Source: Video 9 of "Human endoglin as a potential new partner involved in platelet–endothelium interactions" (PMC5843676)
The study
The authors test whether endoglin, a membrane glycoprotein made by endothelial cells but not by platelets, has a role in the attachment of human platelets to endothelium. They use coated surfaces, cultured cells, patient platelets and mice.

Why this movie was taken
It is one of four flow-chamber movies (Videos 9-12) comparing human aortic endothelial cell (HAEC) monolayers that were untreated, treated with endoglin siRNA, or silenced and then given an endoglin expression vector, with the chemokine CXCL12 used as indicated. Which condition is Video 9 is not stated in the text available; it may be the untreated monolayer, but this is unsure. Washed human platelets are labelled with calcein (green); the HAEC layer is not labelled. Platelets were perfused in, left without flow for 10 min, then exposed to flow at 2 dynes/cm2 (2 min in the methods, 5 min in the movie legend). Single panel, 10x fluorescence microscopy. The printed clock runs from 0:00:00 to 0:02:04. No scale bar is seen.

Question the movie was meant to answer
What happens to the platelets lying on the endothelial layer when flow is applied, and how many, if any, stay in place?

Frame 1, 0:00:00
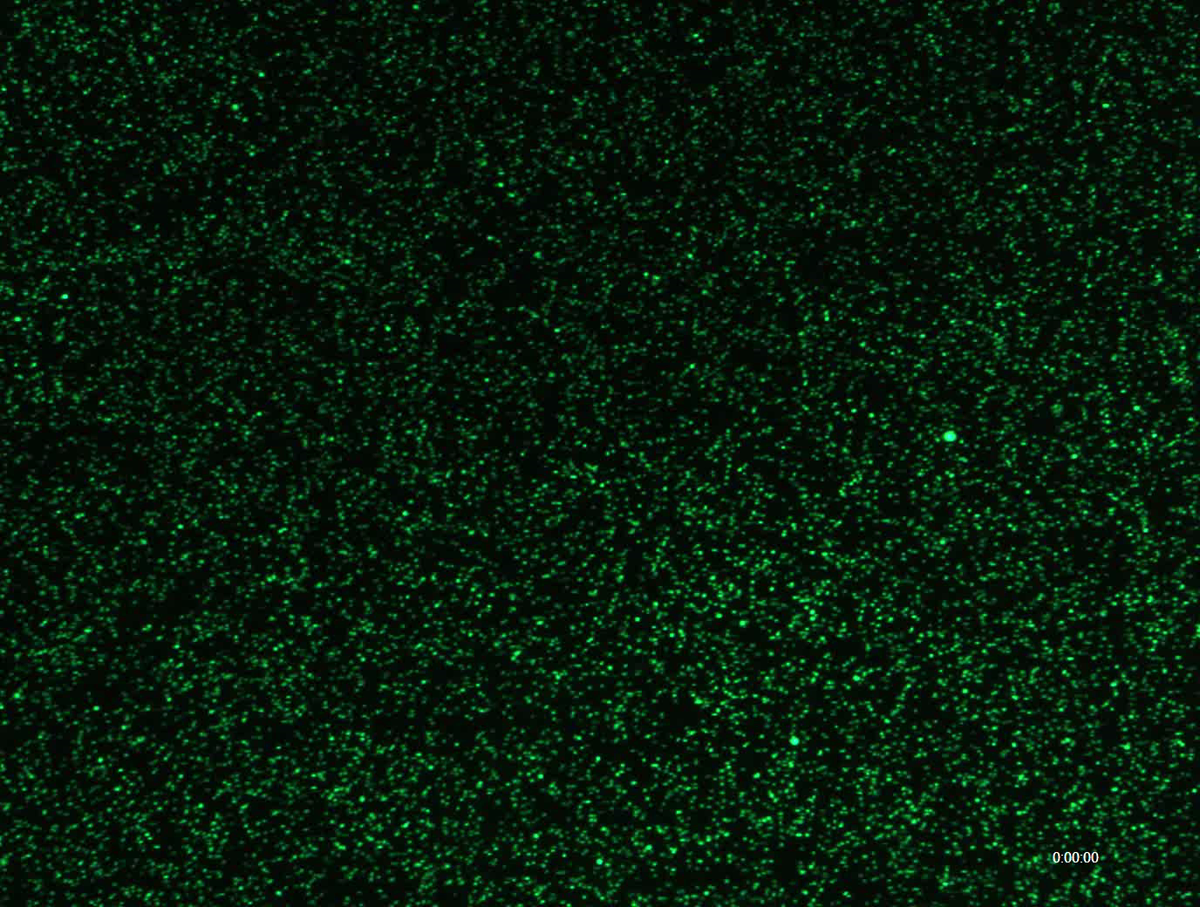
Thousands of human platelets lie over a monolayer of aortic endothelial cells, and this frame alone cannot tell which are attached and which have only settled during the 10 min without flow. Their calcein signal shows that they are live and intact, since esterases must cleave the dye and an unbroken membrane must hold it. The endothelium is unlabelled, so its cells and junctions cannot be seen.

Healthy endothelium normally keeps platelets off by releasing nitric oxide and prostacyclin and by degrading ADP with CD39. Platelets hold on when their integrins, chiefly αIIbβ3, switch to a high-affinity state and find a ligand. Human endoglin carries an RGD motif that such integrins could recognise, and CXCL12 can prime platelets through CXCR4; whether either acts in this chamber is unknown.

The platelets are spread across the whole field, mostly as separate points, so they have not aggregated widely. Two larger, brighter bodies may be small platelet clumps or contaminating leukocytes. Regional brightness differences may partly reflect uneven illumination.

Flow at 2 dynes/cm², low for an artery, will now test the bonds: platelets merely resting should be swept away, while those with enough load-bearing bonds should stay.

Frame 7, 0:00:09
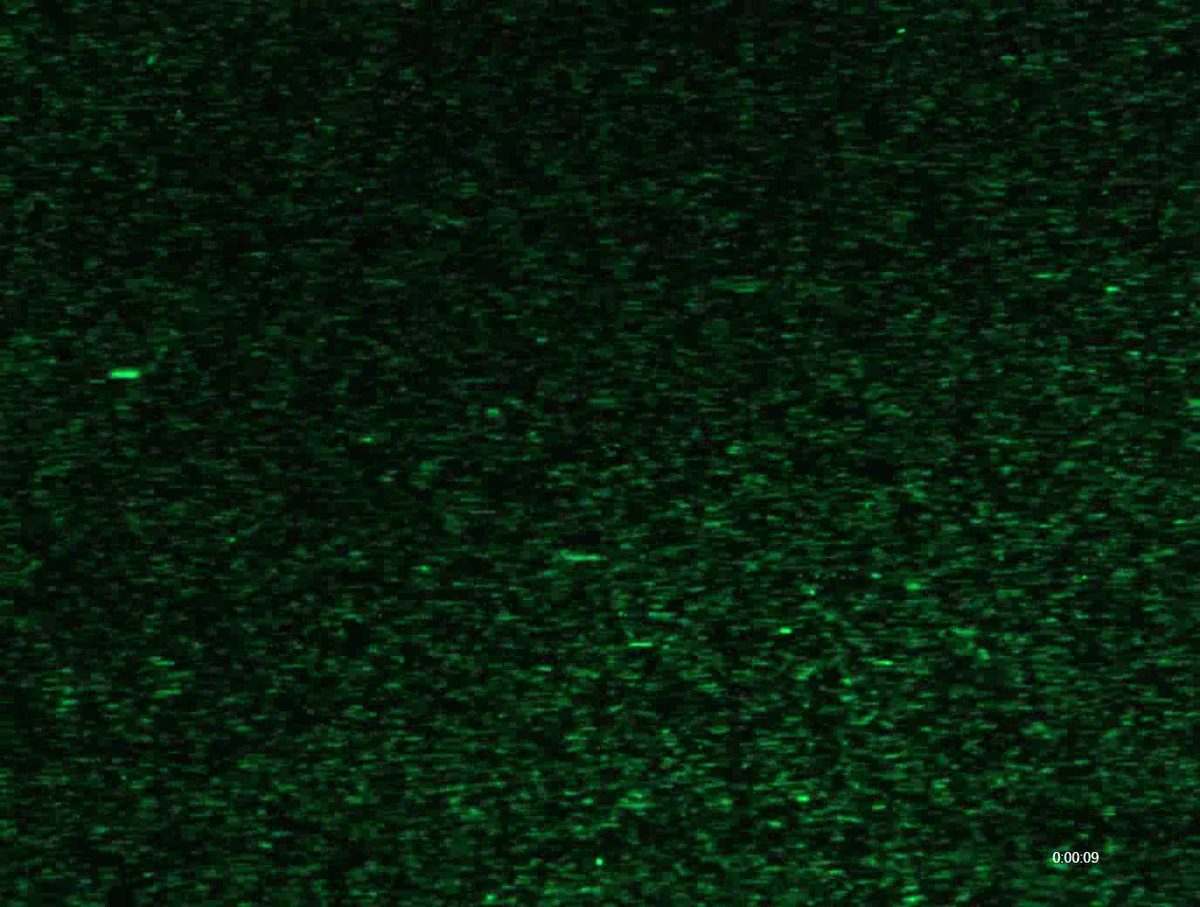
Nearly all the platelets are now moving downstream with the fluid, so most were resting on the endothelium without bonds able to hold them. Movement begins within the first second or so and speeds up: single points become streaks that lengthen through 9 s, as expected while shear builds up. Dimming of individual platelets mainly reflects their light being smeared along their paths, not calcein loss.

The two brighter bodies are swept off too, so their size did not mean attachment. The larger one travels about twice as fast as the smaller, probably because it reaches further from the wall into faster fluid.

At least one platelet-sized point, near the lower edge, stays put and sharp from the start, consistent with firm adhesion, though the ligand is unknown. A few other compact points might be held as well. Platelets still arriving from upstream keep the field crowded, so the attached fraction cannot yet be counted.

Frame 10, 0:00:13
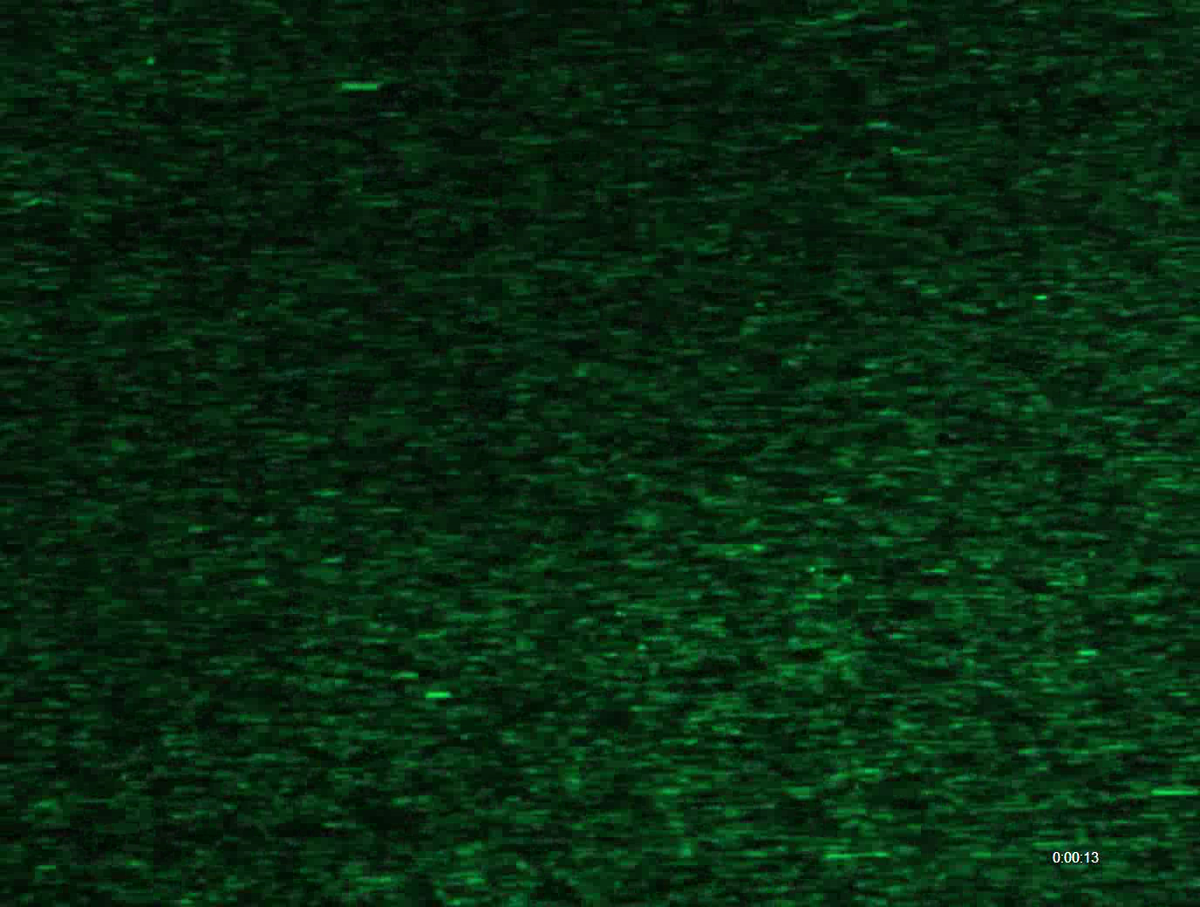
Platelets are still being carried over the endothelium, and probably faster: the streaks of ordinary platelets are visibly longer at 13 s than at 9 s, as if shear were still building toward its set value. Larger bright bodies appear at different places from frame to frame, so these are new clumps or cells in transit rather than ones captured by the endothelium.

The haze between streaks has also brightened. Platelets travelling above the focal plane and overlapping smears probably explain this, although a focus change around 12 s may add to it; more dye per platelet is unlikely.

The platelet near the lower edge has probably lost its hold. It is in place and bright at 10 s but missing at 12 and 13 s, whereas a compact point near the upper downstream corner stays visible through the same blur, so masking is the less likely reading. Bonds that carried the early, weak drag may have failed as the load rose. The corner point is now the better candidate for a held platelet. Traffic remains too dense to count the attached fraction.

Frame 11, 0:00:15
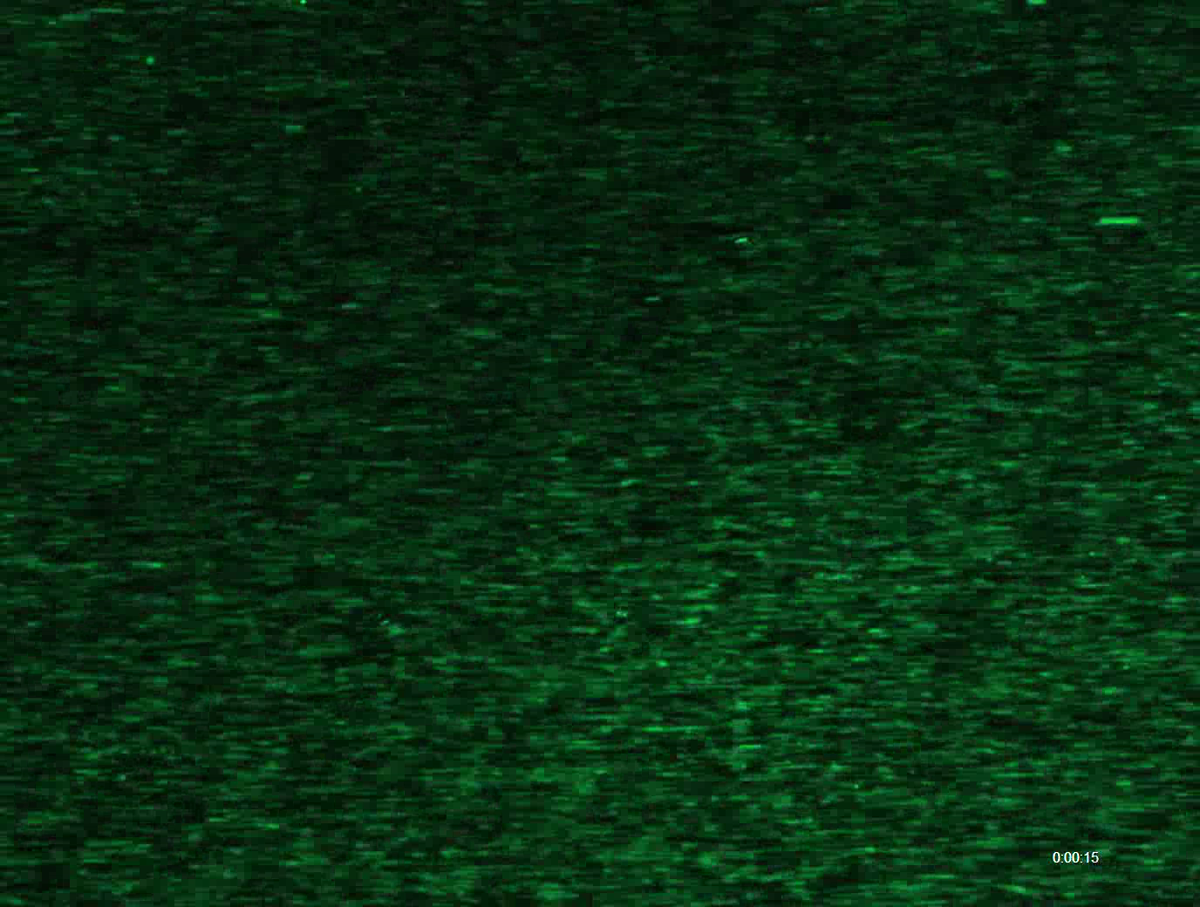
Platelets keep streaming over the endothelium, and almost none become held in these two seconds. Ordinary platelets still smear into streaks, perhaps slightly longer than at 13 s, so the near-wall flow is at least maintained.

The compact point near the upper downstream corner is unchanged in place and still round while its neighbours are drawn out, which strengthens the case for a firmly held platelet. A second sharp point is now at the upper edge, but one sighting cannot separate arrest from slow passage.

The load is small: for a sphere about 2 µm wide at the wall, 2 dynes/cm² gives a drag of roughly 6 pN. In single-molecule studies, αIIbβ3–fibrinogen bonds usually withstand tens of piconewtons (PMC5636895), so even a few active integrin bonds could hold a platelet. The moving majority therefore probably have almost no such bonds, whether because their integrins are resting or the endothelium offers little ligand. Passing platelets still prevent a count.

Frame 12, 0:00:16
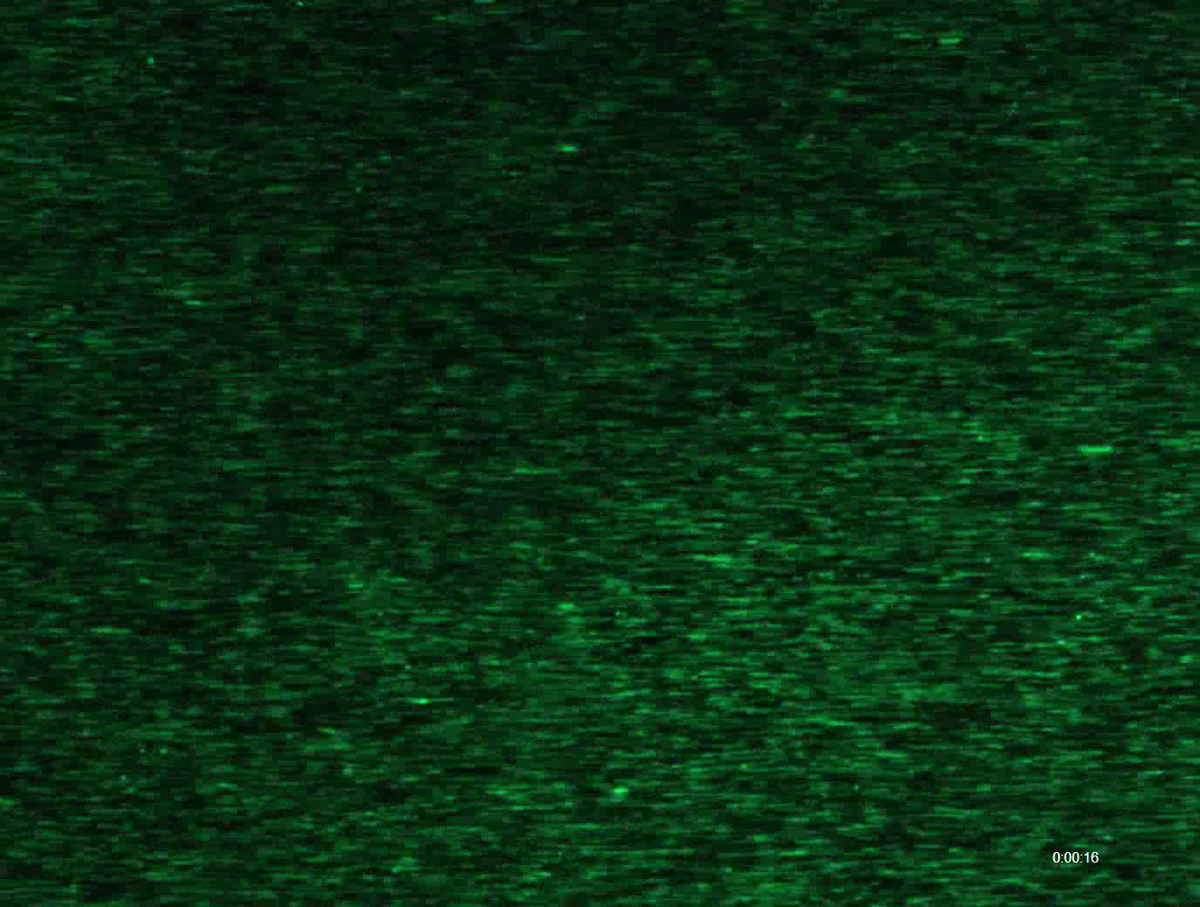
Most platelets keep sliding over the endothelium, with streak length and density little changed since 15 s, so there is no sign of a new wave of capture or release.

A small minority does seem to resist the flow. The compact point near the upper downstream corner holds its place again, and a few fainter points, including a close pair near mid-field, also reappear where they were while the streaks around them are replaced. These are probably held platelets, though fixed bright debris could look the same over one second. The sharp point at the upper edge is now only a faint trace, so its arrest remains unproven. The large bright bodies are again at new positions and still in transit.

Any held platelets probably formed their bonds during the 10 min of still contact. Passing platelets touch each spot only briefly, and resting integrins generally bind too slowly for that; fast capture usually relies on GPIb–VWF, mainly at higher shear.

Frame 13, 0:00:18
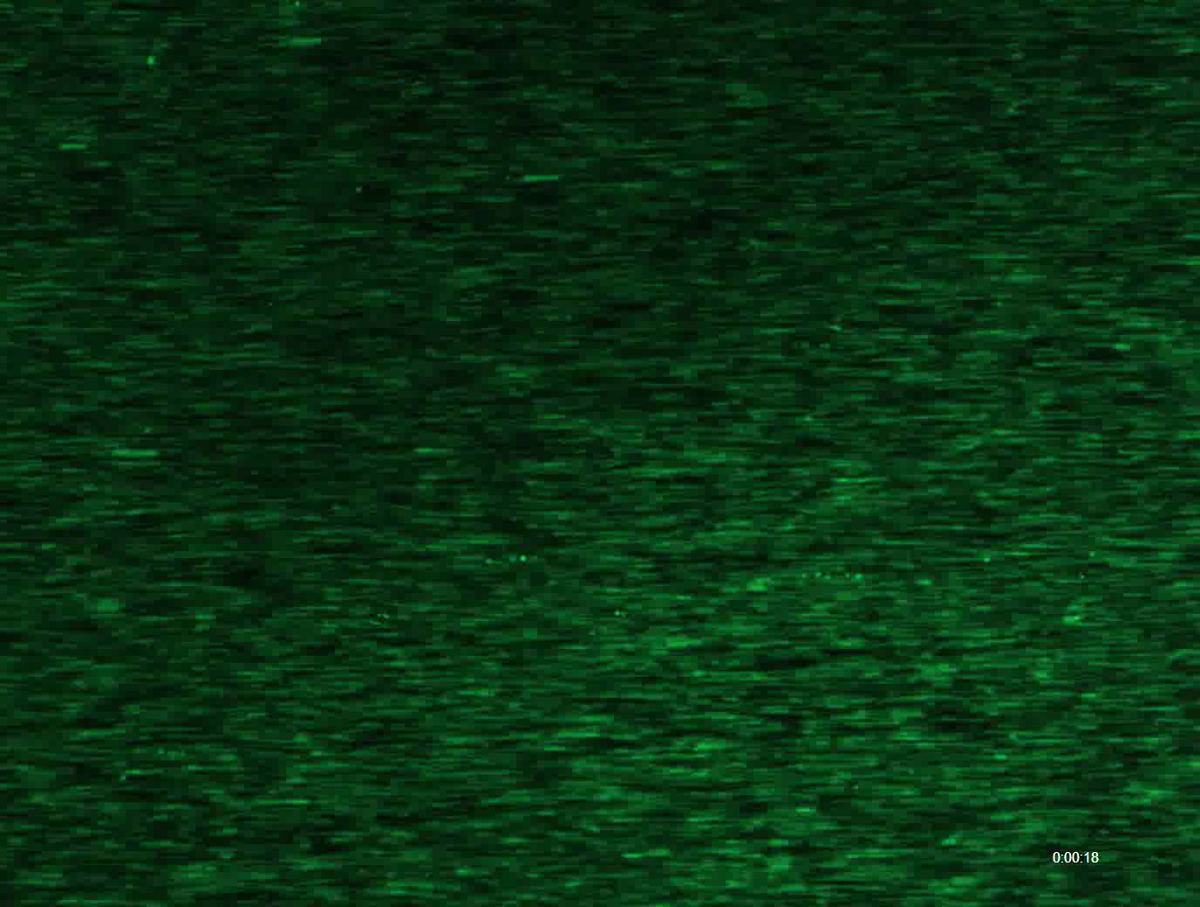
Most platelets are still being carried along, and faster: streaks, including those of the large bodies in transit, are longer than at 16 s, so shear at the endothelium probably has not yet levelled off.

A few platelets appear to withstand this higher load. The compact point near the upper downstream corner and the close pair near mid-field keep their places while the streaks around them are replaced. The point at the upper edge is visible again within about a platelet width of its earlier place, so its fading at 16 s was probably not detachment. Fixed debris remains possible.

Two short rows of dots now lie along the flow, each brightest at its upstream end with fainter dots trailing downstream. If the brightest dot is a held platelet, the tail is not simply its past path, because earlier positions would lie upstream. The rows may instead be several platelets lined up along the flow, cell fragments dragged out behind an anchored one, or partly a trace left by the video. Staying in place later would indicate arrest.

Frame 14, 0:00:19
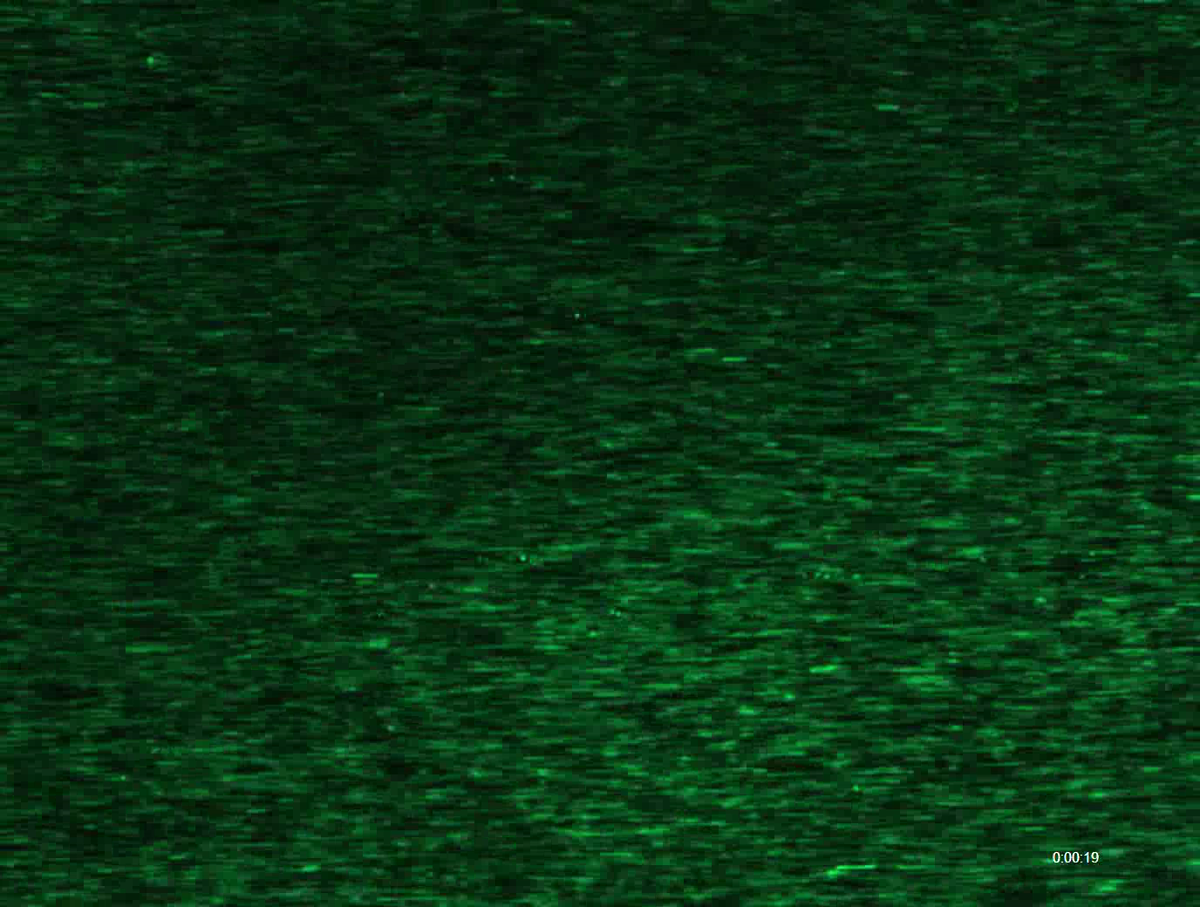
Flow still carries most platelets along at much the same rate, with streaks perhaps a little shorter than at 18 s and about as dense, and there is no wave of capture.

A small minority still resists the drag. The compact point near the upper downstream corner and the close pair near mid-field hold their places, and two faint points nearer the lower edge also recur where they were. If these are platelets, their bonds are surviving the present load, though fixed debris remains possible. The upper-edge point is lost again, so its attachment stays uncertain.

The dot rows have not advanced. The shorter row's bright dot is exactly where it was, as a held platelet's would be, while the longer row has lost some dots and its upstream end is no longer clearly the brightest. One or more platelets may have arrested in each row, but some of the fainter dots may be retained video traces rather than attached cells.

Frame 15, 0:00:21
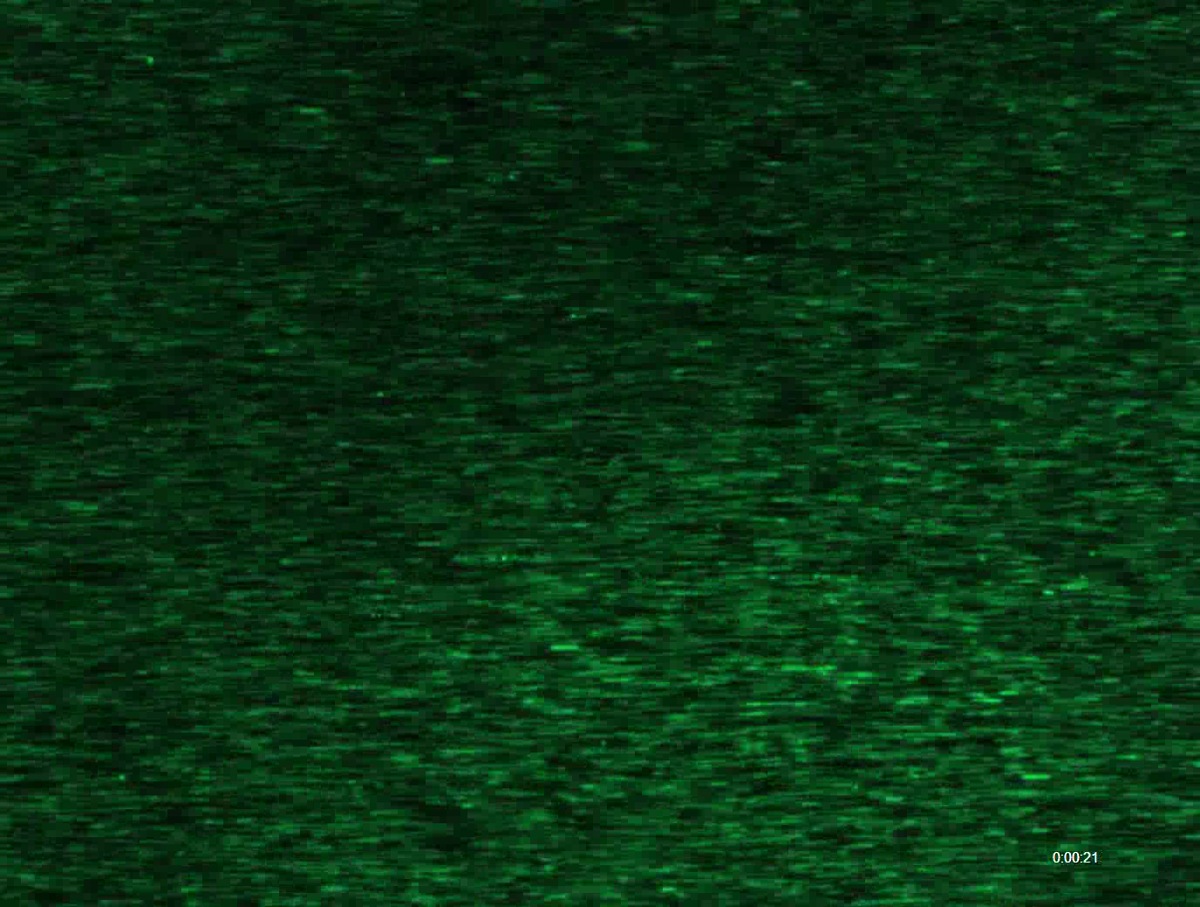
Flow still carries nearly all the platelets over the endothelium, with streaks about as long and as dense as at 19 s. The near-wall speed therefore seems roughly steady, and there is no wave of capture or release.

The two dot rows have mostly broken up. The longer keeps only one or two faint dots, while the brightest dot of the other now lies about four platelet widths downstream of where it sat at 18 and 19 s, on the same line. A platelet whose bonds give way and catch again would step along the drag in this way, thousands of times slower than free transit is not needed to explain it. A second platelet stopping nearby is the alternative.

The point near the upper downstream corner, another below it in the downstream half, and one of the two near the lower edge keep their places, so a few platelets probably remain bonded, though fixed debris is still possible. The close pair near mid-field, in place until 19 s, can no longer be made out; its bonds may have failed, although passing platelets can hide a held cell.

